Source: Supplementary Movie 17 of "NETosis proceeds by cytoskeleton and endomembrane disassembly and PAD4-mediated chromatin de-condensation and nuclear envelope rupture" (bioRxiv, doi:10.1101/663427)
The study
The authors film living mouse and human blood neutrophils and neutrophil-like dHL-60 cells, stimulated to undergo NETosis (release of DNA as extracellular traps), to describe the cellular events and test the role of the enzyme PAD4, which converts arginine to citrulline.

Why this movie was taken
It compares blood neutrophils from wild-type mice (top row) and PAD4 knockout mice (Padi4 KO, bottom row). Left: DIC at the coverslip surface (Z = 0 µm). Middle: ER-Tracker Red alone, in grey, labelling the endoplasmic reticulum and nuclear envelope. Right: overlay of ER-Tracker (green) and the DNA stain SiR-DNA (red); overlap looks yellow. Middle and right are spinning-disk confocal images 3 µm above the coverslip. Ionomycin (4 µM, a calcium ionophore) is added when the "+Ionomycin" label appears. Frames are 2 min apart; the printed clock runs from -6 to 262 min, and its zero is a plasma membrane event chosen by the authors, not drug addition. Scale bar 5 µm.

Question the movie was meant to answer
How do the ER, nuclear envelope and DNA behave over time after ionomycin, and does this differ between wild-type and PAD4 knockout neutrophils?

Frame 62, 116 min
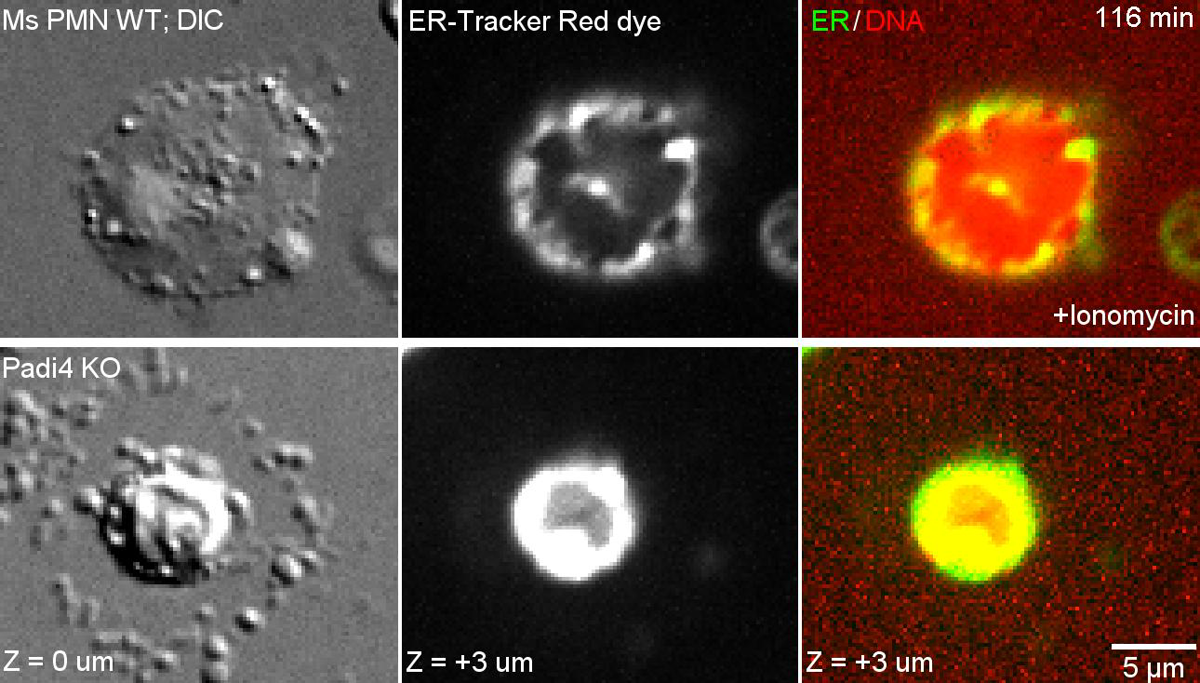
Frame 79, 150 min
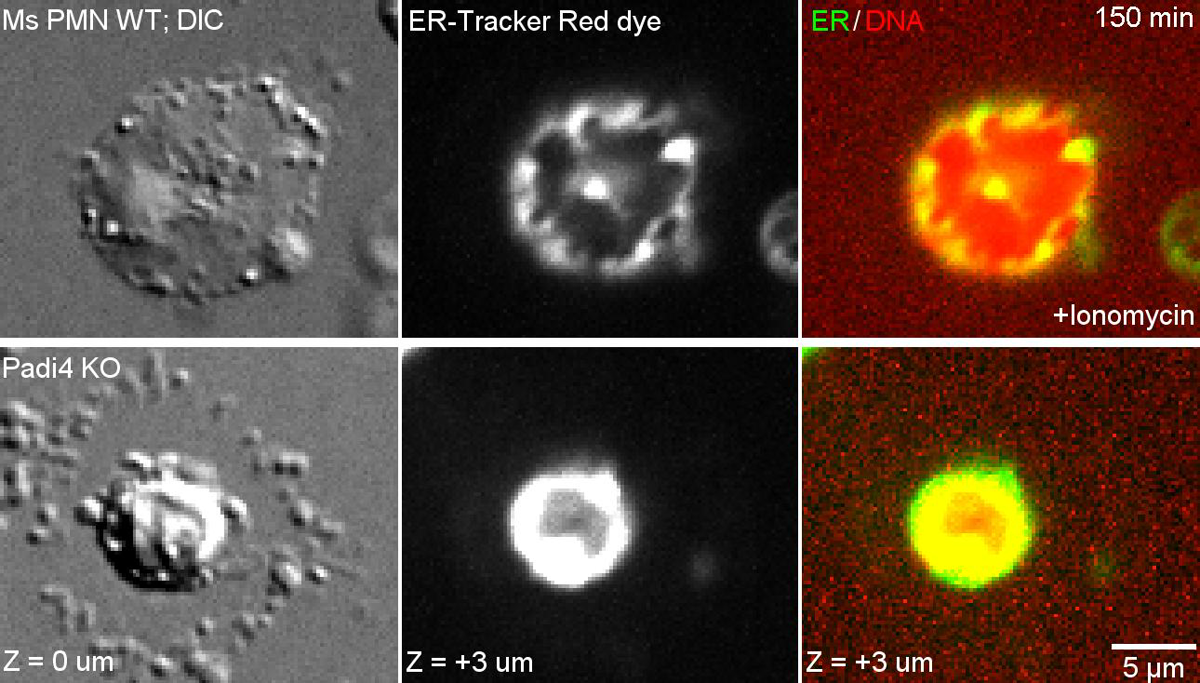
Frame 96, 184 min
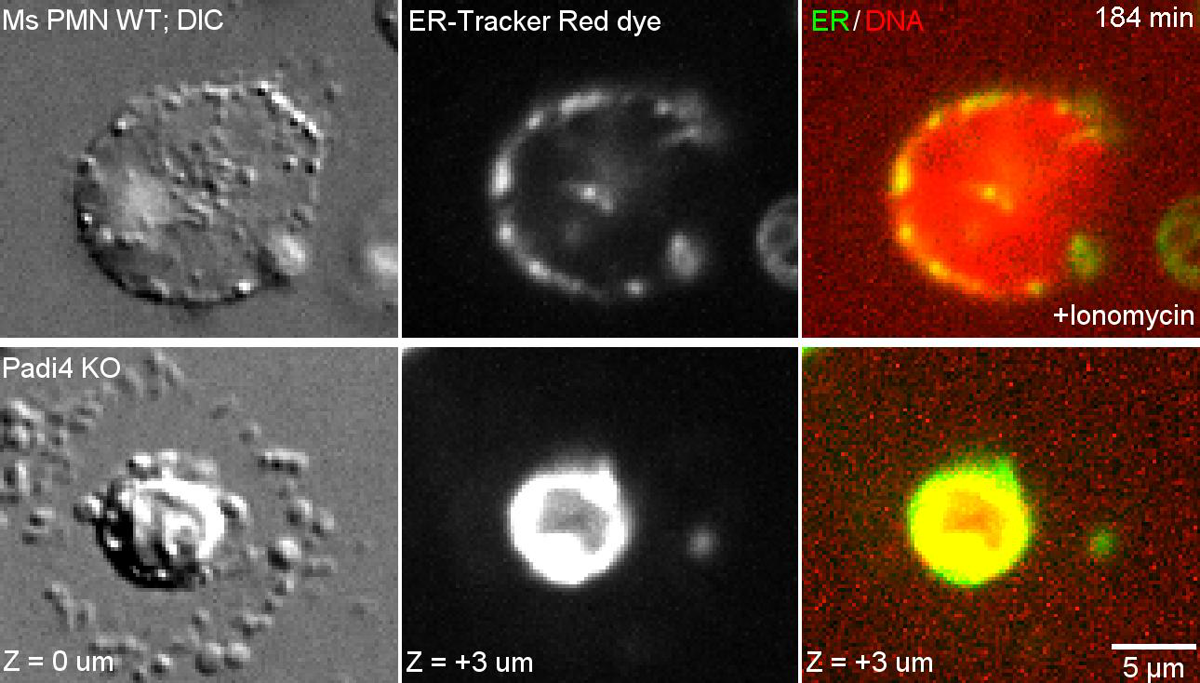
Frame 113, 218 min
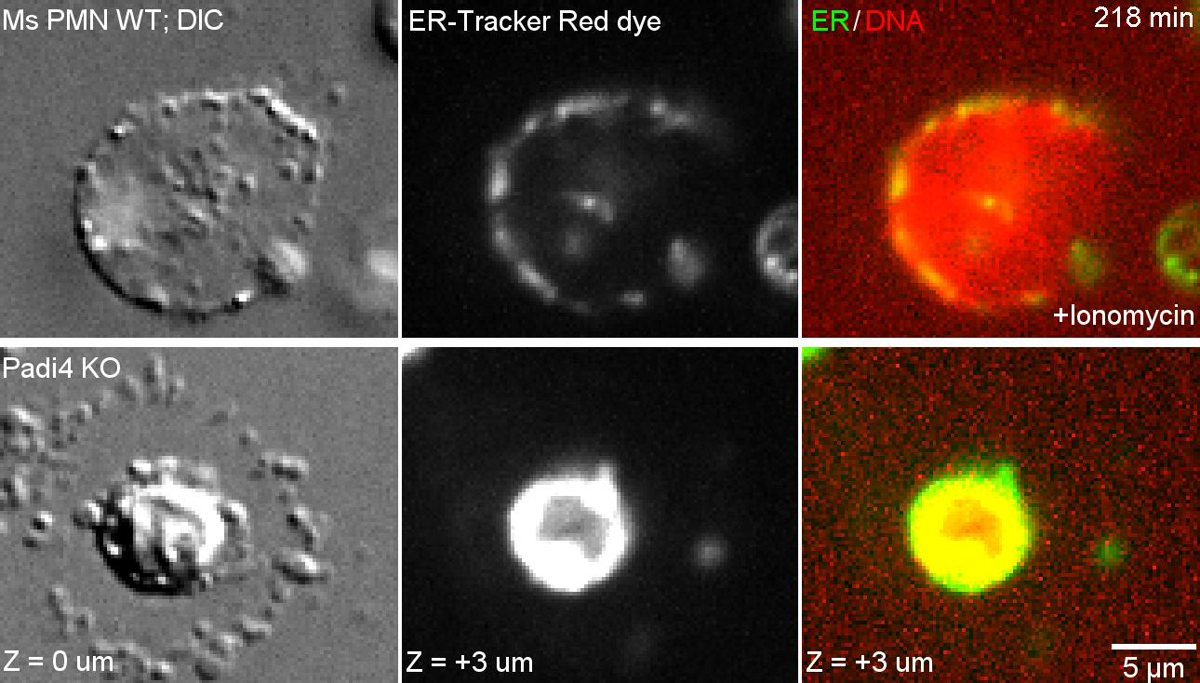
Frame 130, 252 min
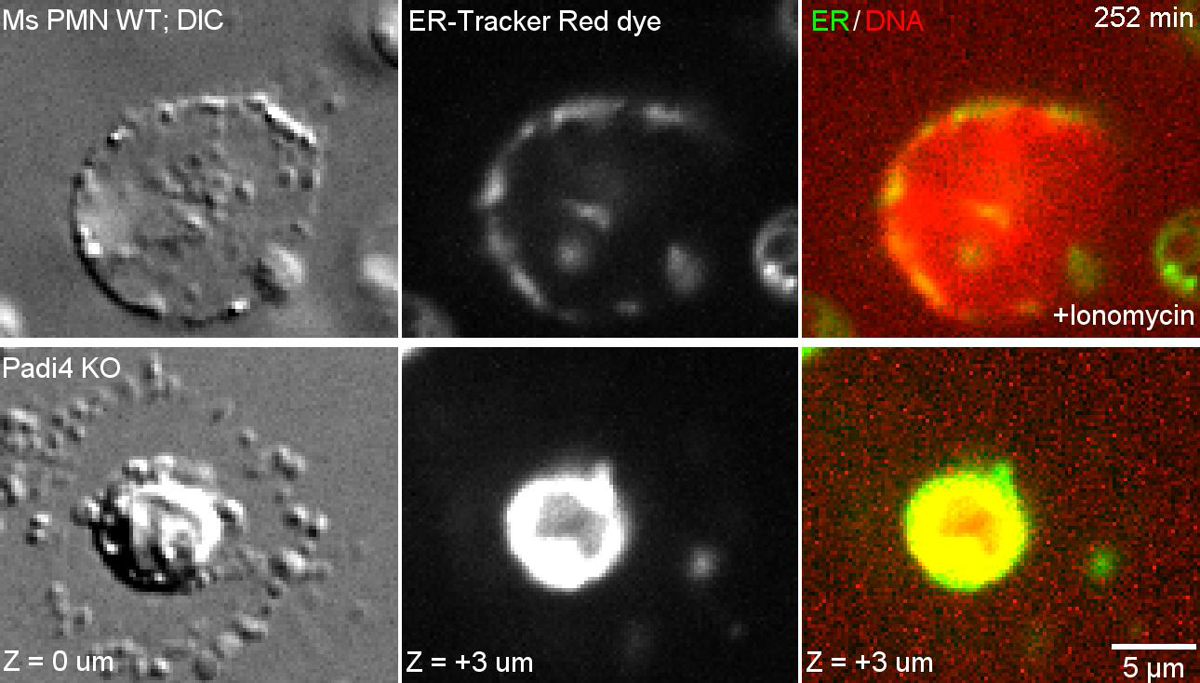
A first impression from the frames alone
Freed chromatin stalls for over two hours, then widens in one 2-min step as one side of the ER ring opens. Seen: after nuclear rupture (44–46 min) the chromatin sits at about 11 µm. Between 178 and 180 min it widens to about 12 µm, the beaded ring becomes a thin broken arc with a wide gap, and the large ER body on that side leaves the plane. DNA beside the gap later dims while the opposite side changes little. Inference: a second barrier (plasma membrane, residual cortex or the membrane-lined periphery) held a loaded chromatin gel and yielded locally. A stall at the cell edge is known in PMA-treated human neutrophils. The later step here differs because DNA does not stream past the footprint at the glass, so it may be a partial or upward breach. Sudden osmotic swelling or a refocus are the main rivals.

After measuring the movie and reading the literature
A dying neutrophil's outer wall finally bursts open
After its nucleus burst, this mouse neutrophil held its loosened DNA inside for over two hours, then changed shape on one side within two minutes as the DNA spread, most likely the final rupture of the cell membrane that the authors and earlier work already describe.

This cell carries no membrane marker, impermeant dye or z-stack, so its membrane rupture is inferred, not seen.

After ionomycin, the wild-type neutrophil rounds its nucleus and the nuclear envelope bursts at 44-46 min. Its DNA fills the cell and stays there, ringed by ER fragments, for a little over two hours. The first reader noticed a second abrupt event between 178 and 180 min. It is real. It is the largest change in the wild-type ER panel after nuclear rupture, and the one knockout cell shows nothing comparable. DNA area at +3 µm rises from 114-120 to 132 µm2 in one frame and to about 141 two frames later. Peripheral ER falls by about a third; the next largest fall among 81 transitions is 9%. The loss is lopsided, 74% on the east and 26% on the west, and DNA inside the eastern rim then dims. One-sidedness alone is not decisive, because passing cells produce similar scores at frames 120-121.

A refocus does not fit: across the same frames a neighbouring cell is unchanged (0.99, against 0.57 for the neutrophil) and debris keeps its usual appearance. Flattening of a leaky ghost is harder to exclude and may accompany the rupture.

The best reading is that the plasma membrane gave way, mainly on one side, beginning extracellular DNA release. The authors label this cell the same way: Figure 5H boxes 46 min as release to the cytosol and 192 min as extracellular release. They show the hole in a dHL-60 cell with a membrane marker and plot mouse release times of 78 ± 48 min with late points.

Sudden late steps occur in all three other wild-type mouse cells followed long enough, in Movies 1 and 16, though these are chosen examples. The closest match is the LPS-treated cell in Movie 1: its DNA reaches the cytoplasm at 36 min, its area is nearly level by 190-224 min, and it then breaches at 224-228 min with DNA outside the footprint. A wait over two hours is therefore seen in 2 of 4 cells.

Neubert and colleagues already describe chromatin swelling to the membrane, being held, and bursting it, often near the side where the nucleus lay. Here the nucleus sat toward the lower right and the loss points right, a rough agreement only.

What remains is detail from one cell: its long delay and the ER label that makes the opening visible. Whether membrane, cortex or ER lining was the limiting barrier, and whether chromatin pressure caused the failure, was not tested. The observation stands, but it is an event the source paper already classifies in this same cell.

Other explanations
1. Flattening or collapse of an already leaky ghost, moving ER out of the +3 µm plane: about 10% as the sole cause. For: ER at Z = 0 is bright and rim-like at 192 min, ER falls in most sectors, basal rim spreads slightly. Against: loss 74% east but 26% west, and progressive DNA dimming on the east. May accompany rupture; a z-stack is needed.
2. Refocus or stage jump: about 3%. Against: neighbouring cell 0.99 and debris 0.92 across the same frames.
3. Osmotic swelling without a breach: about 2%. Against: ring opens and DNA dims beside the gap.
4. Residual actin cortex as the yielding barrier: a variant of the main explanation, untestable here. The paper reports early actin disassembly, and that stabilised actin reduces release, with DNA escaping through a local cortical gap.

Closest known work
PMC6138659 (Neubert 2018, Nat Commun; opened). Same: chromatin expands to the cell membrane, is held there, and the membrane then ruptures; for nuclei near one side, usually near that side; larger cells wait longer. Differs: human cells, mainly PMA, with three phases also shown for LPS and calcium ionophore; mean delay about 34 min (82 to 116 min, PMA) against about 134 min here; no ER label in the passages read.
10.1101/663427 (source preprint; opened): same cell in Figure 5H and the same event class.
PMC7132277 (PNAS version): tried, not available. PMC7502743 and PMC5423591: seen in search only.
Left as new: only the timing and one-sided ER loss in this one cell.

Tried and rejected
Refocus and stage jump: tested with neighbouring cell and debris, rejected. DNA jet past the footprint: not seen. First area measure cropped the cell bottom and was redone. Strong correlation drops at Movie 16 frame 119 and Movie 1 ionomycin frame 60 were inspected: the cell is displaced in the field with little change of shape, so they are not counted as breaches. Correction: my first version said the LPS cell in Movie 1 had no outflow by 210 min; followed to the end, it breaches at 224-228 min. My first version also said the opening side was as predicted by nuclear position; measured, the agreement is only rough.

